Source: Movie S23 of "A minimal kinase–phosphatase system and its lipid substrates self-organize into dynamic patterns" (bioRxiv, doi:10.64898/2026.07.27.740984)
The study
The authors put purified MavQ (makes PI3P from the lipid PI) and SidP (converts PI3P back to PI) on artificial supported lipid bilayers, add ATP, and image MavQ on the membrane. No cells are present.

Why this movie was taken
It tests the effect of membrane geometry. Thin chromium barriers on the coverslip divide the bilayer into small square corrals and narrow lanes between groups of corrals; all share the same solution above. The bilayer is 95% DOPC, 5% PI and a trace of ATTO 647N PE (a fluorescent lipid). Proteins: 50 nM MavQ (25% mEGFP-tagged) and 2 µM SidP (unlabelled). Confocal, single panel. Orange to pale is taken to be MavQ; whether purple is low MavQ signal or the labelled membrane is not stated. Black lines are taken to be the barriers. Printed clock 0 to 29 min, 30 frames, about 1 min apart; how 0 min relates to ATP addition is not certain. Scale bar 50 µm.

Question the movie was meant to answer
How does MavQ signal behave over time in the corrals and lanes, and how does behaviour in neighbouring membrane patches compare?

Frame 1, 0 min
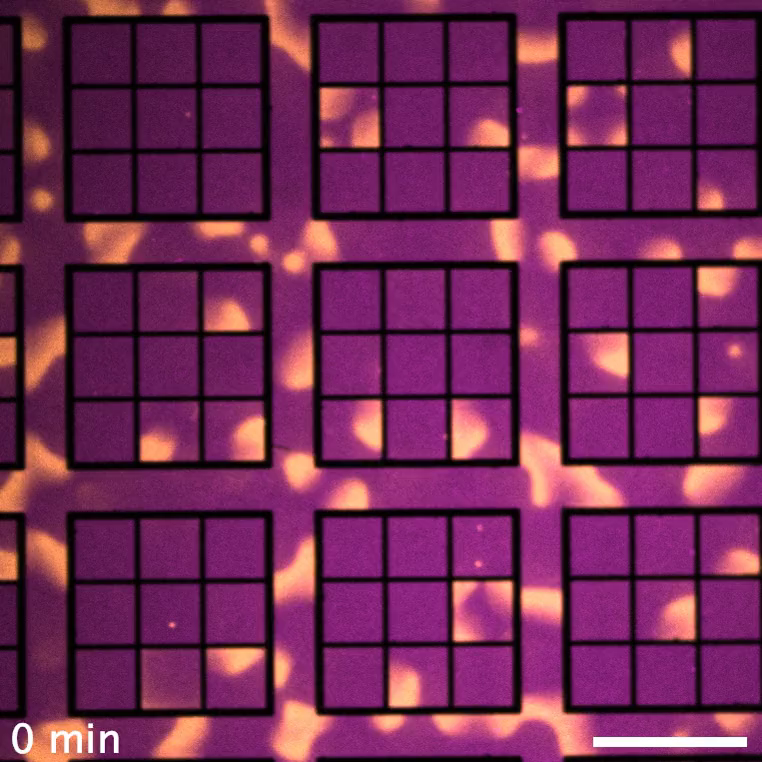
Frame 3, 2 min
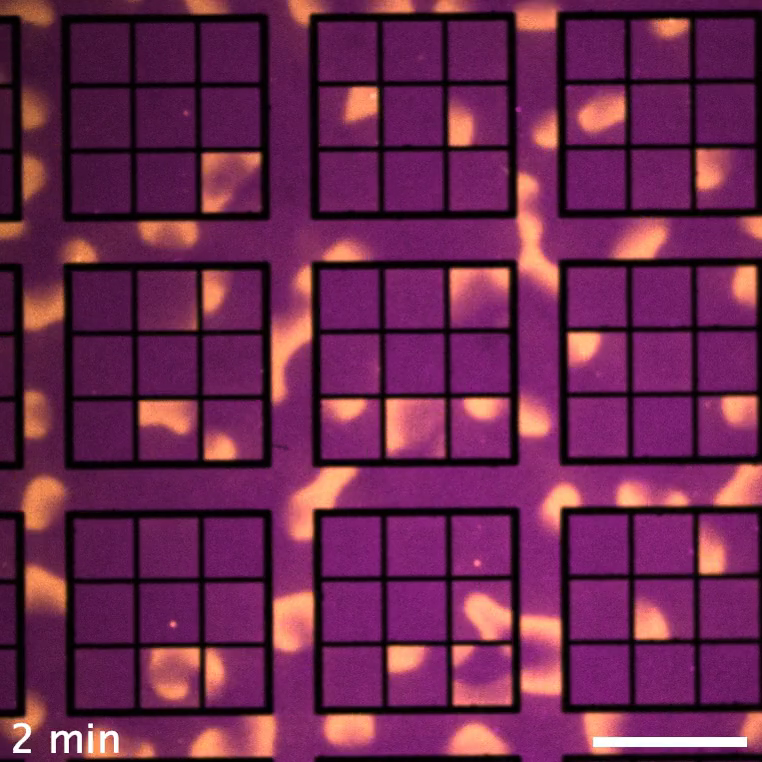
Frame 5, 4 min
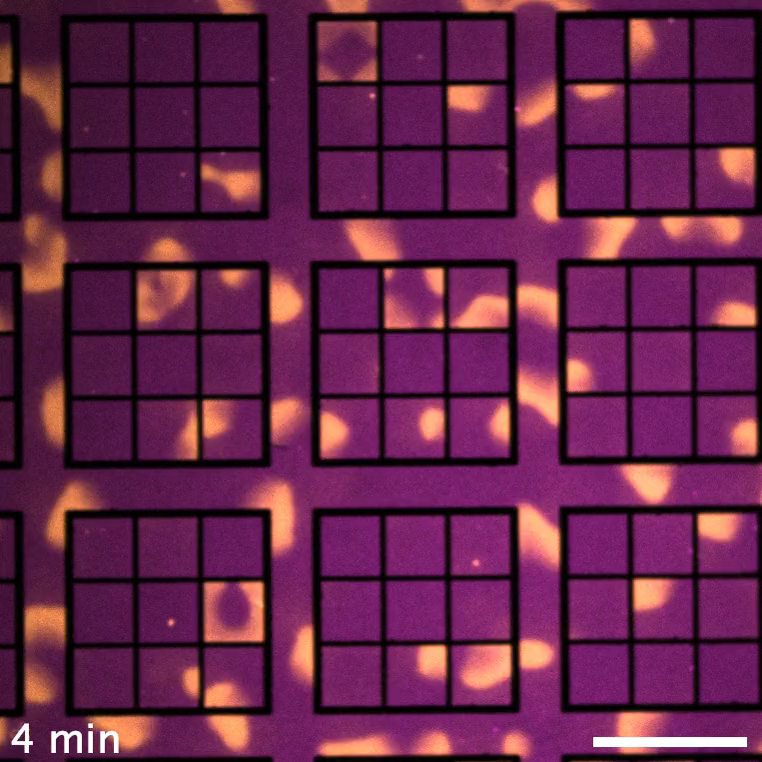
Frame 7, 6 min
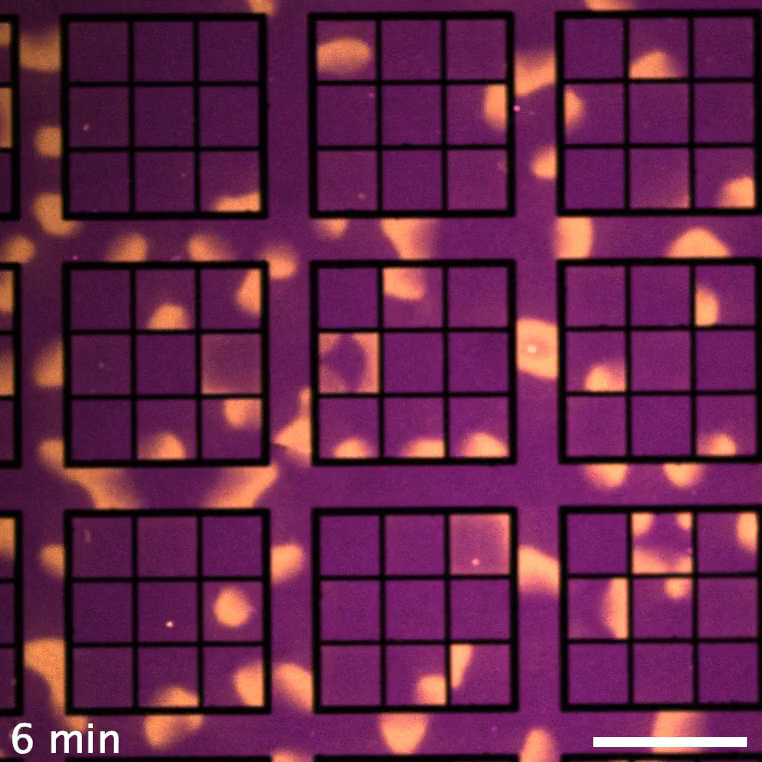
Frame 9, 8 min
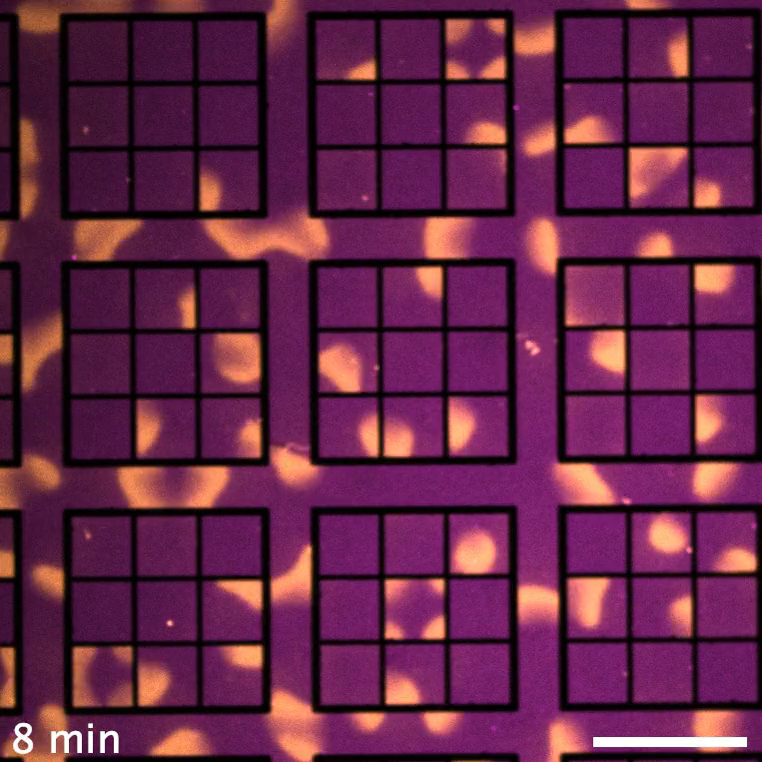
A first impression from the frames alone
MavQ waves have soft advancing edges and sharp rears. Seen: lane bands move soft edge first, and sharp edges mark where they came from, in opposing pairs and in branches alike. Established knowledge: many simple excitable waves have a steep front and slow recovery, so this profile is reversed. Inference: MavQ recruitment builds slowly, then removal is cooperative, for instance by a PI3P threshold for switching SidP clearance or MavQ release. The profile is an intensity reading from MavQ alone.

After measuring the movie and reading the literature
MavQ waves: soft front, sharp rear
On artificial membranes, travelling bands of the bacterial lipid kinase MavQ build up gradually at the front and drop off about three times more sharply at the back; the paper's own profile plots already show this shape, and it resembles the classic bacterial MinD waves.

MavQ adds a phosphate to PI and binds its own product; SidP removes it. On bilayers the pair makes travelling bands. The first reader saw bands move soft edge first and leave a sharp edge behind.

What is seen. In the lanes the front is wider than the rear in 153 of 161 band-frames, whichever way the band travels: about 6.5 against 2.3 µm. At 5.5-5.9 µm/min that is about 70 s to rise and 25 s to fall. Lane and corral edges agree in 28 of 28 frames at mid level. A symmetric synthetic band gives a ratio of 1.01. Bands moving in opposite directions mirror each other in the same frame, so scan, drift and focus do not explain it. The rear is resolved but widened by blur, and a faint tail follows it.

The shape repeats in 4 of 4 other experimental movies opened and in 16 of 16 measurable dynamic S6 panels, so it is not caused by the corrals. In S3 and S5 it fades near the top of the intensity range.

What is not tested is the cause. In one movie (S11) the PI3P probe, at equal MavQ, is about twice as high at fronts as at rears in 26 of 26 frames. In another (S5) SidP leans slightly rearwards at low levels (34 of 39 frames), but less at mid level (24 of 34), and its pooled mean reverses near the top. This fits delayed removal by SidP, whose activity the paper shows is the needed negative feedback. It does not show a threshold or cooperative release, and the probe may be masked at the rear.

One measurement goes against the reader's mechanism. With more SidP the rear does not sharpen at 5 or 10 nM MavQ; mostly the front steepens, and at the highest dose the rear softens. The 2 nM row goes the other way, the 20 nM row is nearly flat, and pixels are coarse, so this is a lead only.

The shape itself is in print. Fig. 1C, 1D, 1F and 3B plot steep-backed, soft-fronted profiles with arrows, and Fig. 4H shows this movie. I found no sentence that compares front with rear or explains it. MinD waves are alike: gradual front, sharp drop where MinE accumulates (PMC3854456). 'Reversed' relative to simple excitable waves is fair, but not unusual for protein waves on membranes.

The published model draws bands with similarly sharp edges on both sides, but too few pixels per edge to decide. Three-colour imaging every few seconds across SidP doses would settle the mechanism.

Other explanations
1. Image artefact (blur, clipping, scan, drift): about 2%. Opposite-moving bands mirror each other in one frame, it appears in confocal and TIRF data, and a symmetric control gives 1.01.
2. Condensate-like rear: MavQ attraction and lipid redistribution hold a dense, sharp boundary with no chemical switch: about 15%. For: the model needs MavQ-directed lipid transport; dense layers exclude lipids. Against: both edges should then be sharp, as they look in the model figures, while the real front is soft. Not tested directly.
3. PI3P running ahead of MavQ sets the soft front, a contributor compatible with the best account: about 35%. For: the probe leads. No lipid diffusion measurement was made.
4. The probe lead is masking: MavQ or SidP competes with FYVE for PI3P at the dense rear, so PI3P itself may not lead: about 25%. Comparing at equal MavQ reduces this but does not exclude SidP masking.
(3 and 4 overlap with the others, so these do not sum to 100%.)

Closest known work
Source preprint PMC13483921 (opened as its PDF): same waves, shape plotted in Figs 1C, 1D, 1F, 3B; not quantified or explained.
PMC3854456 (opened), nearest other work: in MinDE waves, stated to match experiment, the MinD profile 'increases at the wave front and then saturates until it sharply drops', and MinE builds up at the trailing edge. Same: gradual front, sharp rear, antagonist weighted rearwards. Differs: ATPase pair, no lipid turnover, strong MinE rear peak v a small and inconsistent SidP bias.
PMC5473585 (opened, passages only): mentions an altered wave profile in a MinE mutant; no lipid enzymes.
PMC6432713 (search listing only): Ras/PIP3 waves; profile not checked.
Left as new: only the widths and times, and the SidP-dose trend below.

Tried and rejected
First S11 normalisation used late bright frames: early ratios were 3.2, 1.03 and 0.72 at levels 0.3, 0.5, 0.7; normalised on frames 5-32 they are 3.1, 3.2 and 2.2. At level 0.7 with whole-movie normalisation S3 and S5 ratios are also near 1 (1.13, 1.17), so the asymmetry is clear only at low-to-mid levels there. First S6 measure, per-field normalised, gave the same dose trend; its early window for 2 nM/20-fold gave 0.93. Speck-only panels (2 nM/200 and 400-fold) give 1.13-1.16, and 2 nM/100-fold, called minimal coverage, gives 3.5, so sparse fields can mislead. The model claim is weakened: S20 cannot prove symmetry, and I did not rerun the model because exponents are garbled in the text. Folders for S21 and S22 were on disk but not opened by me and not used.

